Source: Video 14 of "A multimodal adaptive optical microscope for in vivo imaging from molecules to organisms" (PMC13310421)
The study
The authors built MOSAIC, a microscope that switches between several imaging modes, all with adaptive optics to correct blur caused by the sample, and tested it on cells, embryos and tissue.

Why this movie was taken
It demonstrates adaptive optical lattice light-sheet structured illumination (super-resolution) imaging in live zebrafish embryos at 14 h post-fertilization. A transgene labels all cell membranes (mem-2x-mChilada); injected mRNA labels mitochondria (cox8-StayGold). The text cites this movie for the eye and for a brain time-lapse (hindbrain in the figure) of 60 time points, 93 s apart, denoised frame by frame. The file opens with a title card and has several sections; their full order is not known. The last has four views of a mitotic cell and its neighbours: membrane gray, mitochondria of the dividing cell coloured by mitochondrial length per cell volume (blue less, red more), mitochondria of other cells magenta. Scale bar there 2 µm; clock apparently h:min:s.

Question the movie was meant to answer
How are mitochondria shaped and arranged in cells of the living embryo, and what happens to them over time, including in a dividing cell?

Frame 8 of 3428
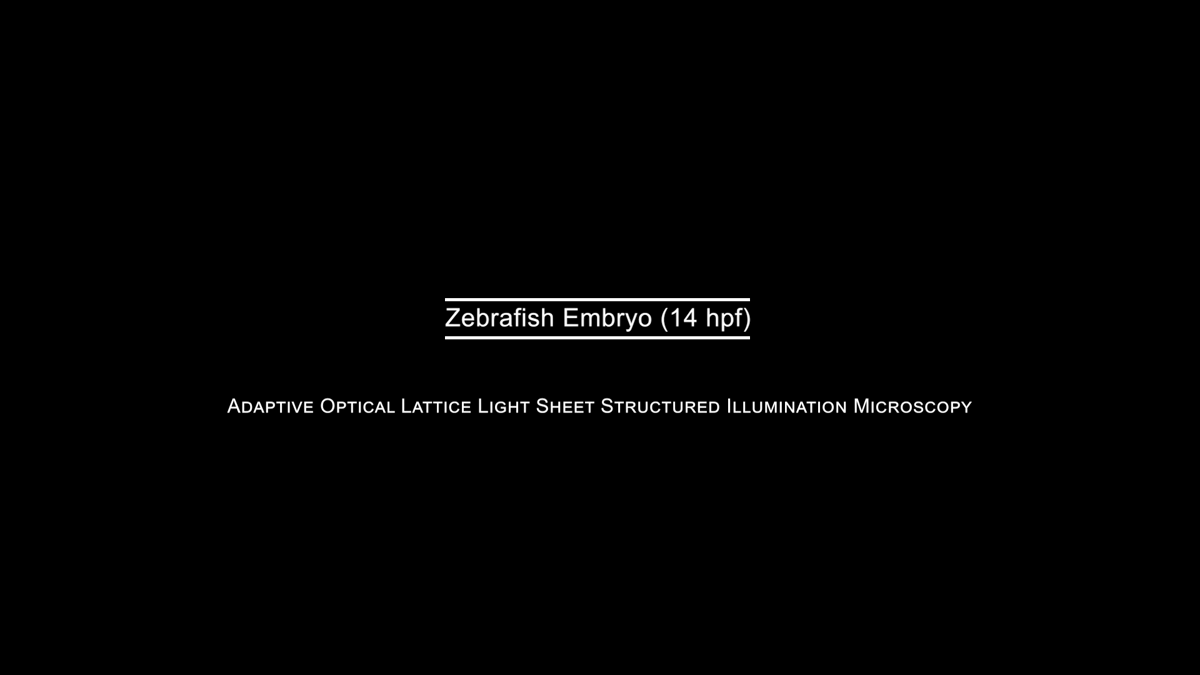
The system is the zebrafish embryo at 14 hours post-fertilization, early in somite formation, when the optic vesicles have bulged from the forebrain and the hindbrain is still a solidifying rod of neuroepithelium. Its progenitors are known to be elongated, tightly packed and rapidly cycling, and they typically round up near the apical midline to divide. The membrane transgene outlines each cell, while cox8-StayGold, made from injected mRNA and imported into the mitochondrial matrix, shows where the mitochondria lie and how they are shaped, though not directly how hard they respire.

In interphase cells generally, fusion by mitofusins and Opa1 balances fission by Drp1, and microtubule motors spread the organelles along the cell. In cultured cells entering mitosis, Cdk1–cyclin B signalling promotes Drp1-driven fission, and mitochondria loosen from microtubules and disperse, so both daughters inherit a share; they cannot be made from scratch. The experiment asks whether cells crowded inside living tissue behave this way, following eye and brain cells, the brain every 93 s, and measuring mitochondrial length per cell volume in a dividing cell.

The state of the cells is not yet known: this frame is a title card giving only species, age and method, so mitochondrial form and cell-cycle stage must await the images.

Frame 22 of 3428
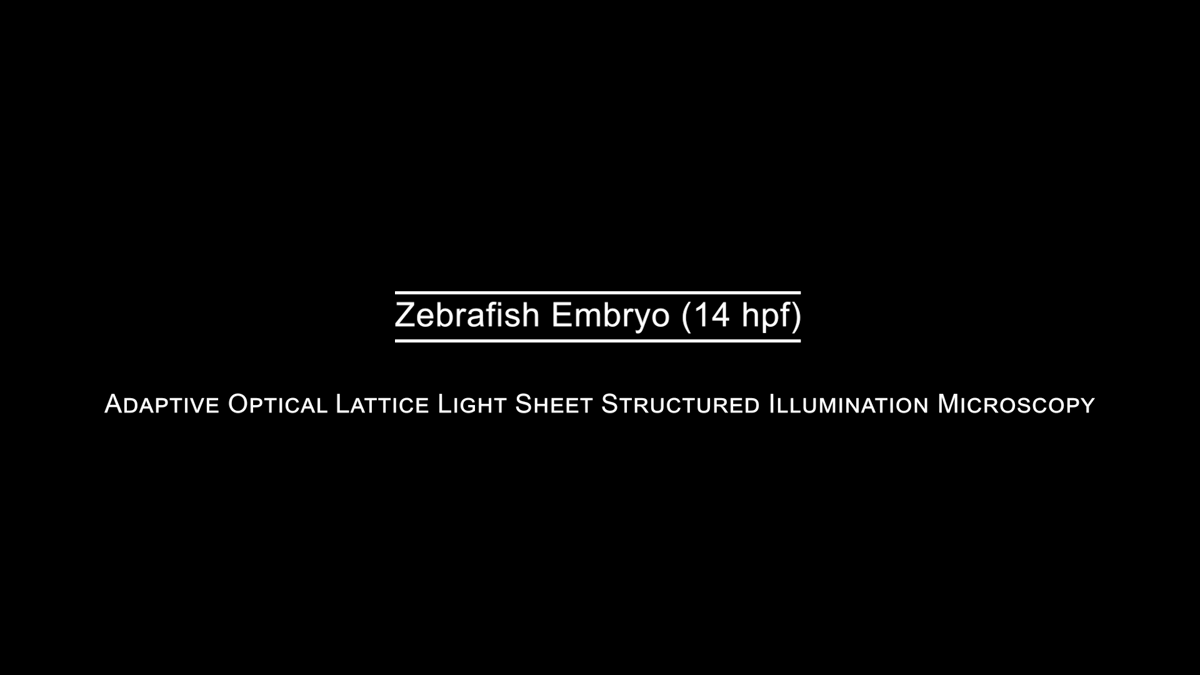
The embryo's cells are still unseen: the title card is all that is on screen, so this interval carries no evidence about mitochondrial form, cell shape or division, and no biological time can be said to have passed.

The method named on the card does matter for what the cells can reveal later. Mitochondrial tubules in animal cells are typically only a few hundred nanometres wide, close to the limit of conventional light microscopy, and in thick, yolk-rich embryonic tissue extra blur can make neighbouring tubules look like one. Structured illumination with adaptive correction should therefore help separate a truly fused network from short mitochondria that merely lie side by side. Even so, a break in the cox8-StayGold signal will not by itself prove fission, because a tubule could also be thinly labelled or move between time points; a lasting separation followed over several time points would be stronger evidence.

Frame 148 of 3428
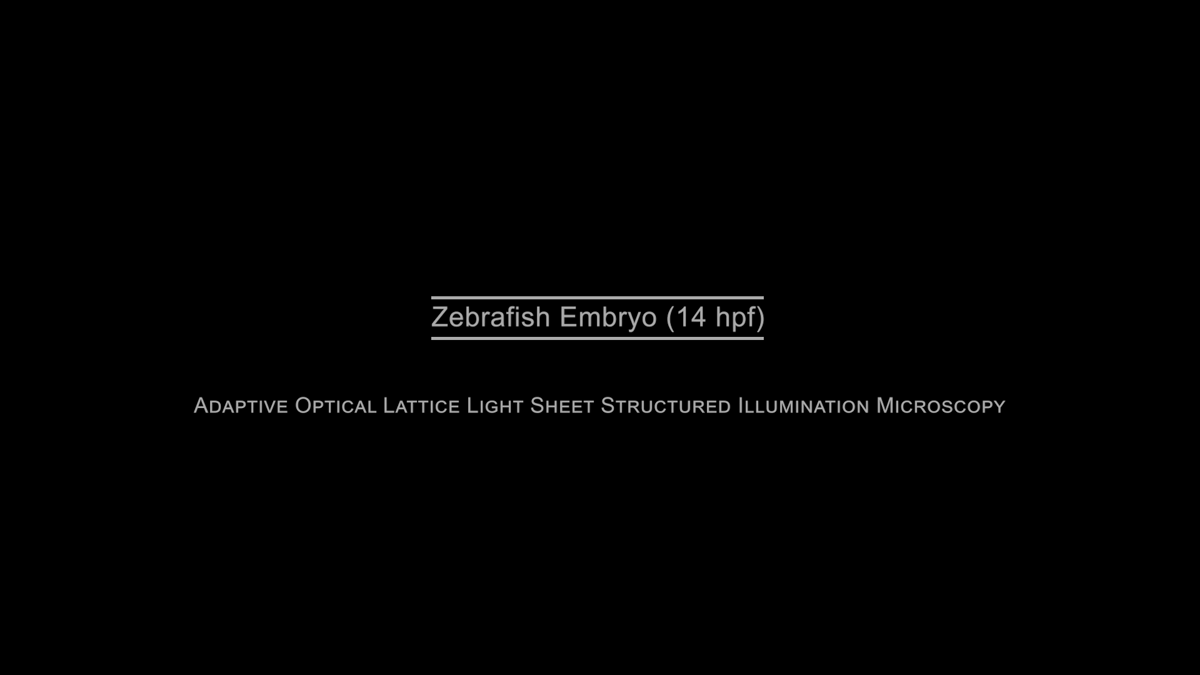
The embryo's cells have still not come into view. Only the title card is present, and it is fading out, so the loss of brightness is an editing transition and says nothing about fluorescence, mitochondrial form or cell division. No biological time can be assigned to this interval.

One point is worth holding ready for the first tissue images. The membrane label comes from a transgene, so cells can keep making it, whereas cox8-StayGold comes from a finite dose of injected mRNA that is shared out and degraded as the embryo's cells divide. By 14 hours the mitochondrial signal probably depends largely on protein made earlier and retained in the matrix, helped by StayGold's known photostability. Cells may therefore differ in brightness because they inherited different amounts of the message, so a dim cell need not have fewer mitochondria; shape and arrangement will be safer readouts than intensity.

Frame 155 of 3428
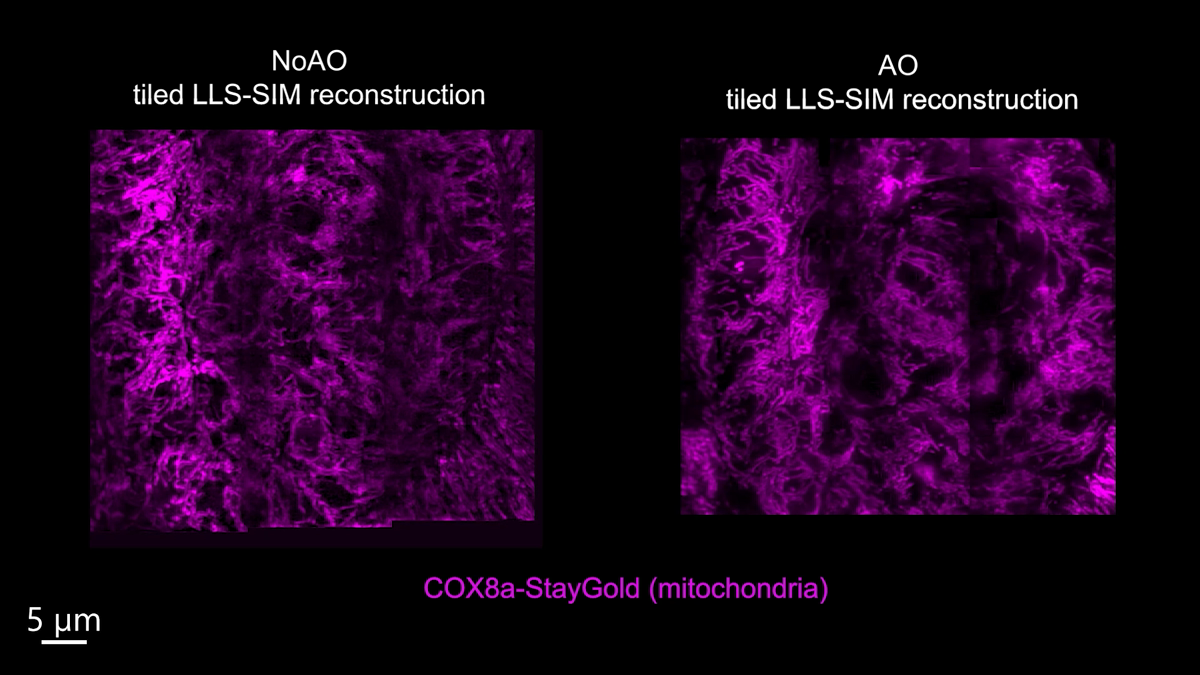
The embryo's cells come into view, and most keep their mitochondria as long, curving tubules rather than isolated grains. The cox8-StayGold signal forms threads that wrap around dark, rounded spaces about 5 µm across, most likely nuclei, which the matrix marker cannot enter. In many places neighbouring threads run side by side, as expected if motors spread mitochondria along microtubules in elongated, crowded cells. Such long tubules suggest that fusion at least keeps pace with fission, though a still view cannot measure either.

A few cells look different: near the centre of the AO field, mitochondria encircle a small dark core in a rounded profile about 10 µm wide. This could be a cell rounding for mitosis, or an interphase cell cut across its long axis; without membrane or DNA signal the two cannot be separated.

Straight-edged brightness steps follow the image tiles, so they do not mark different cell types. No mitochondria visibly move within this interval.

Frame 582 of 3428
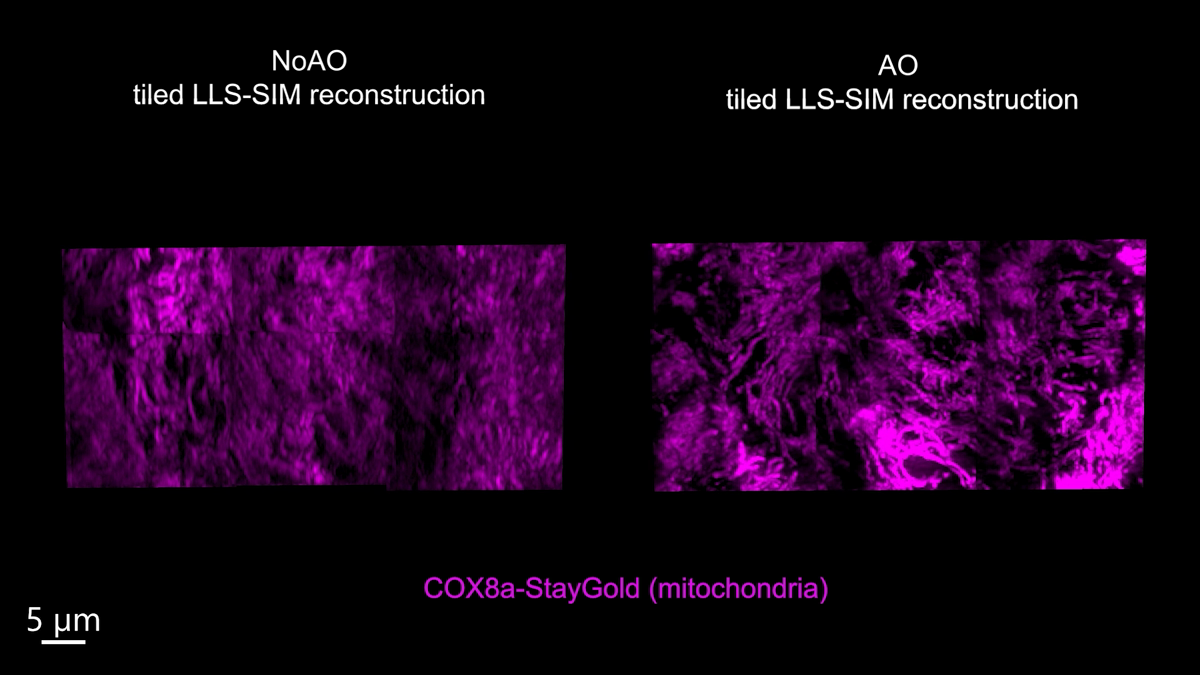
The embryo's cells prove to be organised into a layered organ. Successive cut planes, apparently moving through depth rather than time, reveal a rounded mass roughly 30–40 µm across with curved, concentrically arranged cells, bordered in part by a thin dark gap that excludes mitochondria. Around it, the membrane label outlines slender cells pointing outward, with mitochondrial threads running along their length. This is probably a lens primordium within retinal neuroepithelium, although lens tissue is usually still a placode at 14 hours. Mitochondria thus appear to follow each cell's long axis, probably along its microtubules.

The rounded profile I suggested might be mitotic is more likely part of this concentric arrangement.

In the final side view, AO resolves long tubules curving around probable nuclei. The parallel streaks without AO are depth blur, so they do not show mitochondrial alignment. No fission, fusion or division can be read from this change of viewpoint.

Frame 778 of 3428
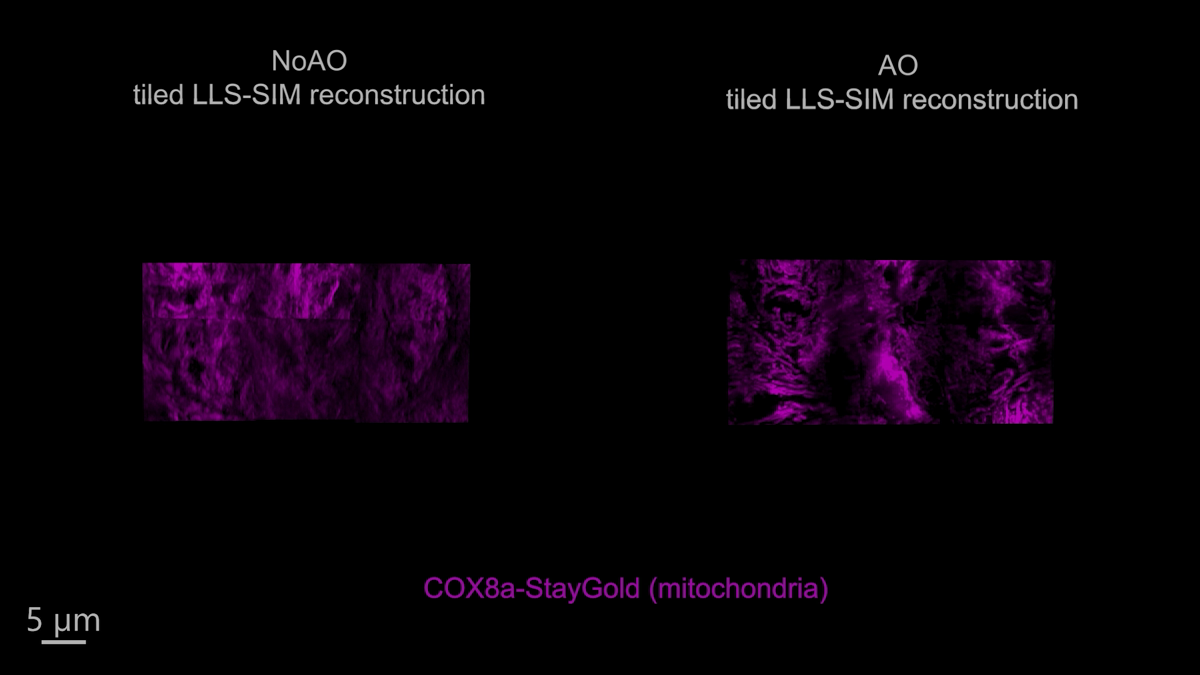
The cells keep the same tubular mitochondria throughout this block of tissue. Successive side-on cuts with AO show long matrix-labelled threads curving past dark, probably nuclear, spaces, so the extended form is not peculiar to one layer. In cells flanking the central mass, threads gather into bundles that run in a shared direction in some cuts and look short and tangled in others. Probably the same elongated cells are being cut along or across their length, so a short profile need not mean Drp1-driven fission.

In one cut, mitochondria form a thick ring around a dark core in the central mass. This could be a cell sliced across its nucleus or one rounded for mitosis, and without membrane or DNA signal it stays undecided. It is gone in the next cut, which reflects the change of plane.

The hazy central signal in the last cuts is too poorly resolved to judge mitochondrial shape, and the final dimming is an editing fade. No biological time has demonstrably passed.

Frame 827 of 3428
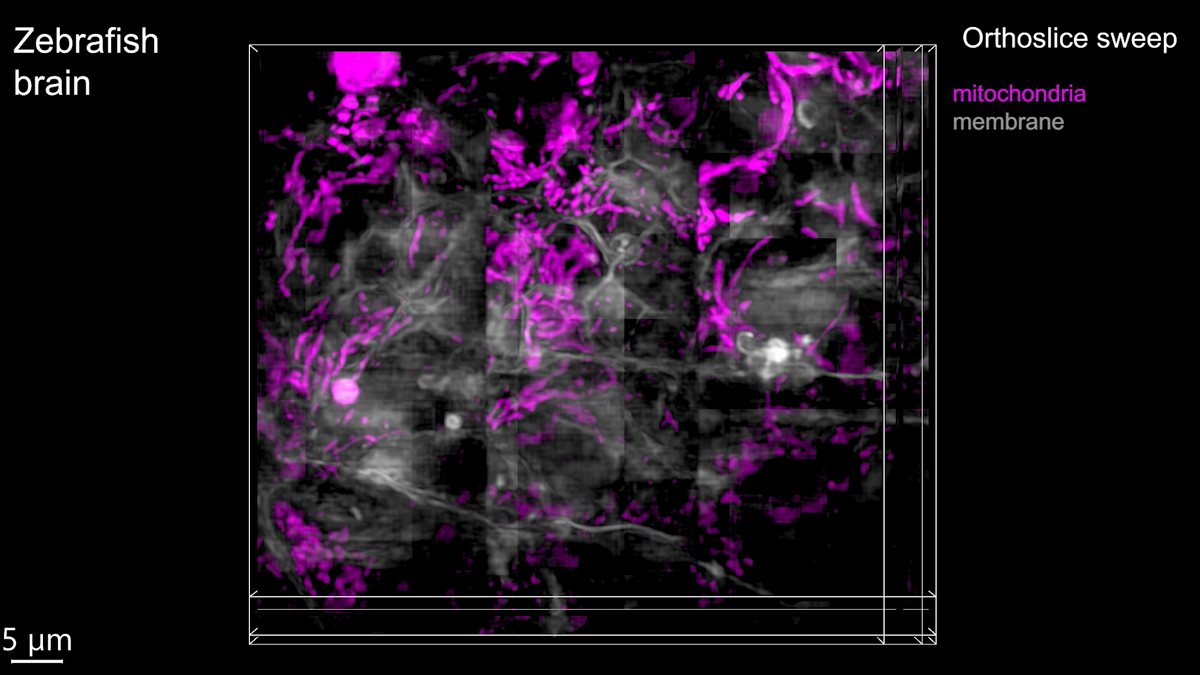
Brain cells now appear with mitochondria and membranes shown together, so mitochondria can again be assigned to cells. This is a different tissue region entered through an orthoslice sweep, so its differences from the previous view are not changes over time. Membranes meet at three-way junctions between polygonal cells, and one thin border or process runs for tens of micrometres, which suggests that this cut passes through broad or obliquely sliced cells, perhaps near the tissue surface.

Mitochondria look more varied here: some cells hold curved tubules several micrometres long, while others are packed with short rods and grains. The grains could be fragments made by Drp1-driven fission or tubules cut across their length; following them through depth would help decide. Other outlined cells show few mitochondria, probably from uneven mRNA inheritance or the plane passing through nuclei, though tile edges also alter brightness.

Round bodies of about 1–3 µm, one carrying both signals and another a membrane-rimmed ring, could be vesicles or cell debris; neither shows that a cell is dying.

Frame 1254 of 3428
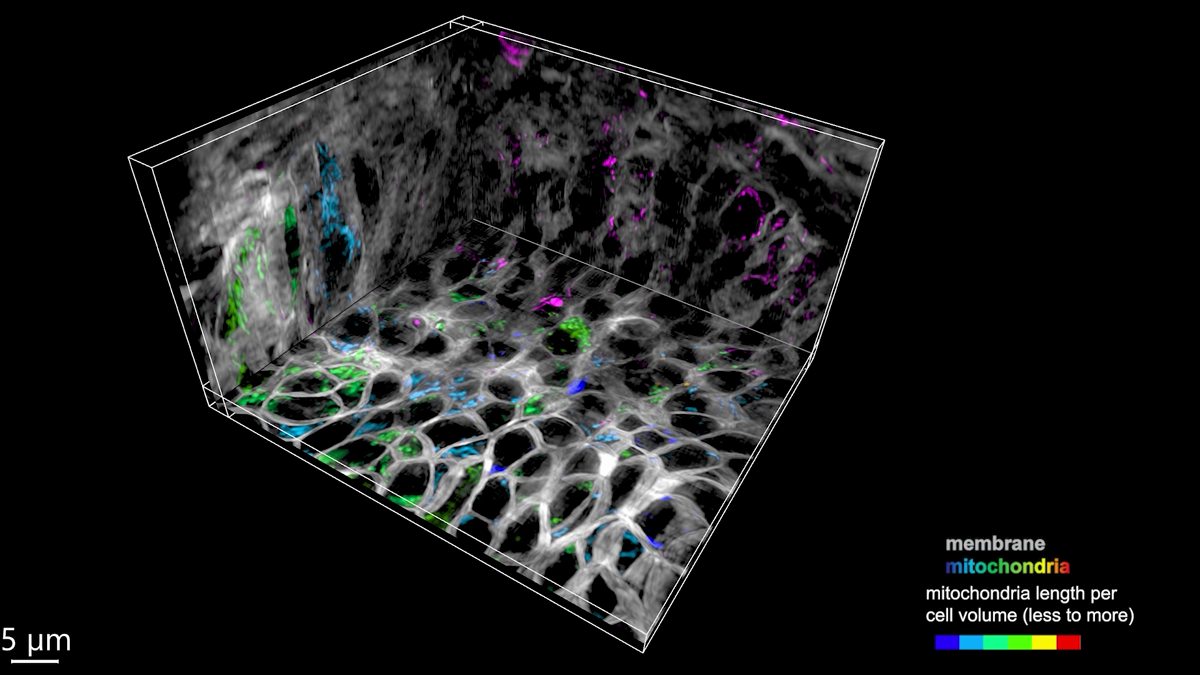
The brain cells form a tightly packed epithelium in which each cell is a tall column, probably the neuroepithelium. Cut across, membranes close into polygons roughly 5–8 µm wide, many almost filled by a dark core, probably the nucleus, with mitochondria squeezed into the remaining rim and corners. Cut lengthwise, cells are slender and their mitochondria run as strands along the long axis. Many of the short rods and grains noted earlier are therefore probably tubules cut across, which weakens the case for fragmentation.

Total mitochondrial length per cell volume is now assigned to each cell. Most fall in the low to middle range, a few reach the upper end, and neighbours often differ. This could reflect cell-cycle stage, growth or unequal inheritance, but weak cox8-StayGold labelling or imperfect segmentation could also lower a cell's value. The ratio does not measure respiration or fission. These differences come from moving the cut planes, not from elapsed time.

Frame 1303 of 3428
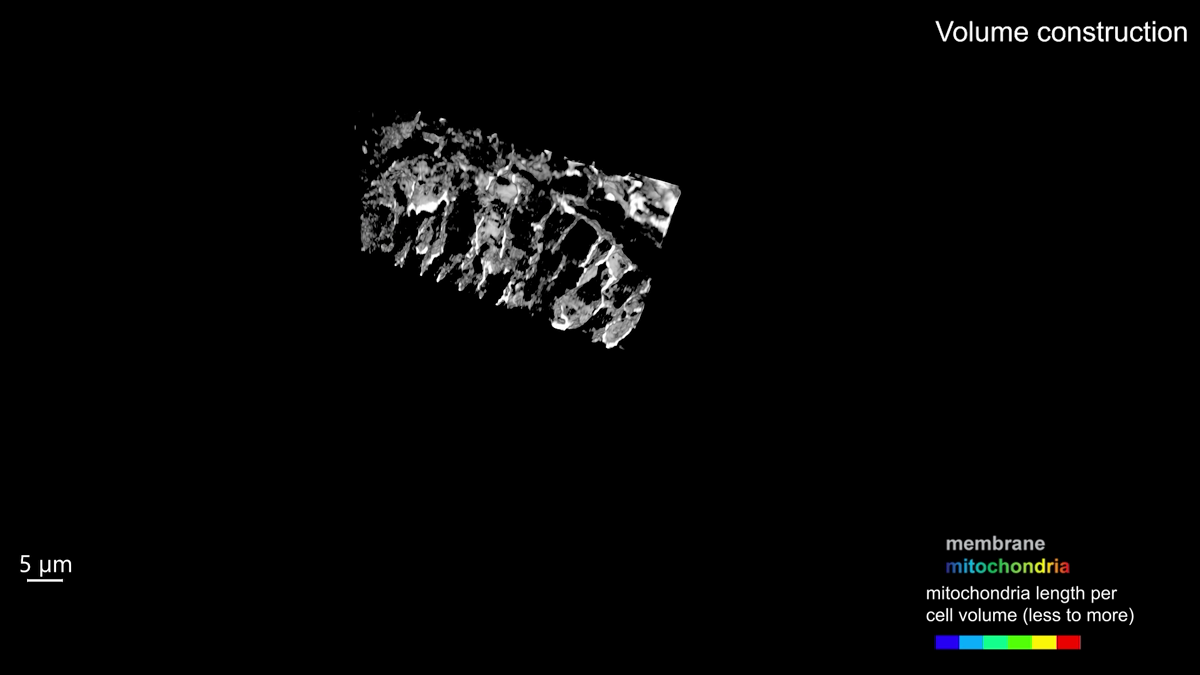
The brain cells show no change in shape or mitochondrial arrangement: the cut tissue is held still, then gives way to a volume assembled piece by piece, so no biological time has demonstrably passed. The held view does show that one cell gathers its mitochondria into a cap on one side of its dark, probably nuclear, core. That would be expected if the nucleus fills most of a narrow cell's width and leaves the organelles little room beside it.

In the first slab of the new volume, membranes stand as roughly parallel partitions a few micrometres apart beneath a more continuous, sheet-like layer. This fits tall cells packed side by side and supports the columnar reading, with the upper layer possibly marking a tissue boundary. The spaces are probably cell interiors, and broken walls probably reflect the rendering cutoff rather than holes in membranes. Mitochondria have not yet been added, so their absence says nothing about the cells.

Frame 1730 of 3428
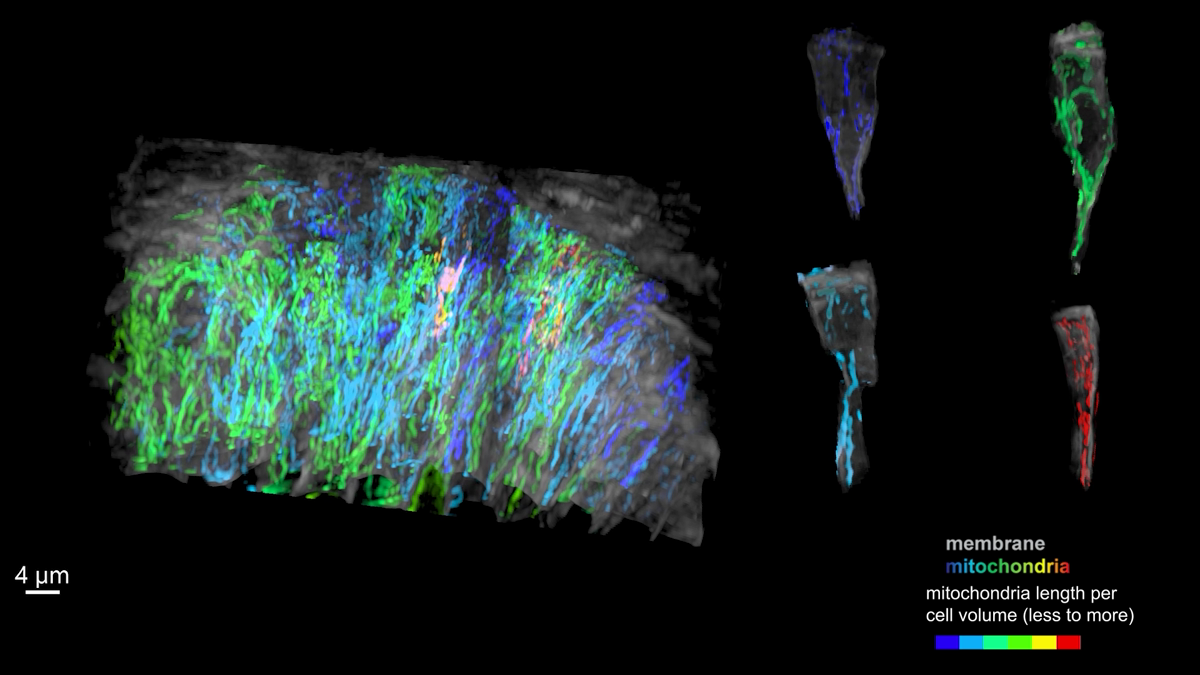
The brain cells stand as tall columns, many wedge-shaped, with mitochondria running along most of their height, the architecture expected of neuroepithelial progenitors. Three of the four cells lifted out of the tissue are broad at one end and taper toward a narrow stalk or point; the highest-ratio cell is slimmer and nearly even in width. Mitochondria spread along the cortex of the broad part, in one cell around a large dark space that is probably the nucleus, then gather into tight strands in the stalk. Microtubules aligned with the long axis probably guide them there, although crowding by the nucleus could produce the same pattern.

With all cells shown, these strands form a nearly parallel array, supporting the idea that many short profiles were cross-cut tubules. The highest- and lowest-ratio isolated cells are about equally tall and similarly small in outline, yet the first is crossed by many more mitochondrial strands. Its high score therefore probably reflects more mitochondria, with its slim build adding to it. The flat membrane-rich layer above has few displayed mitochondria, possibly because its cells were not segmented.

Assembly and rotation explain these changes; no growth or fusion is shown.

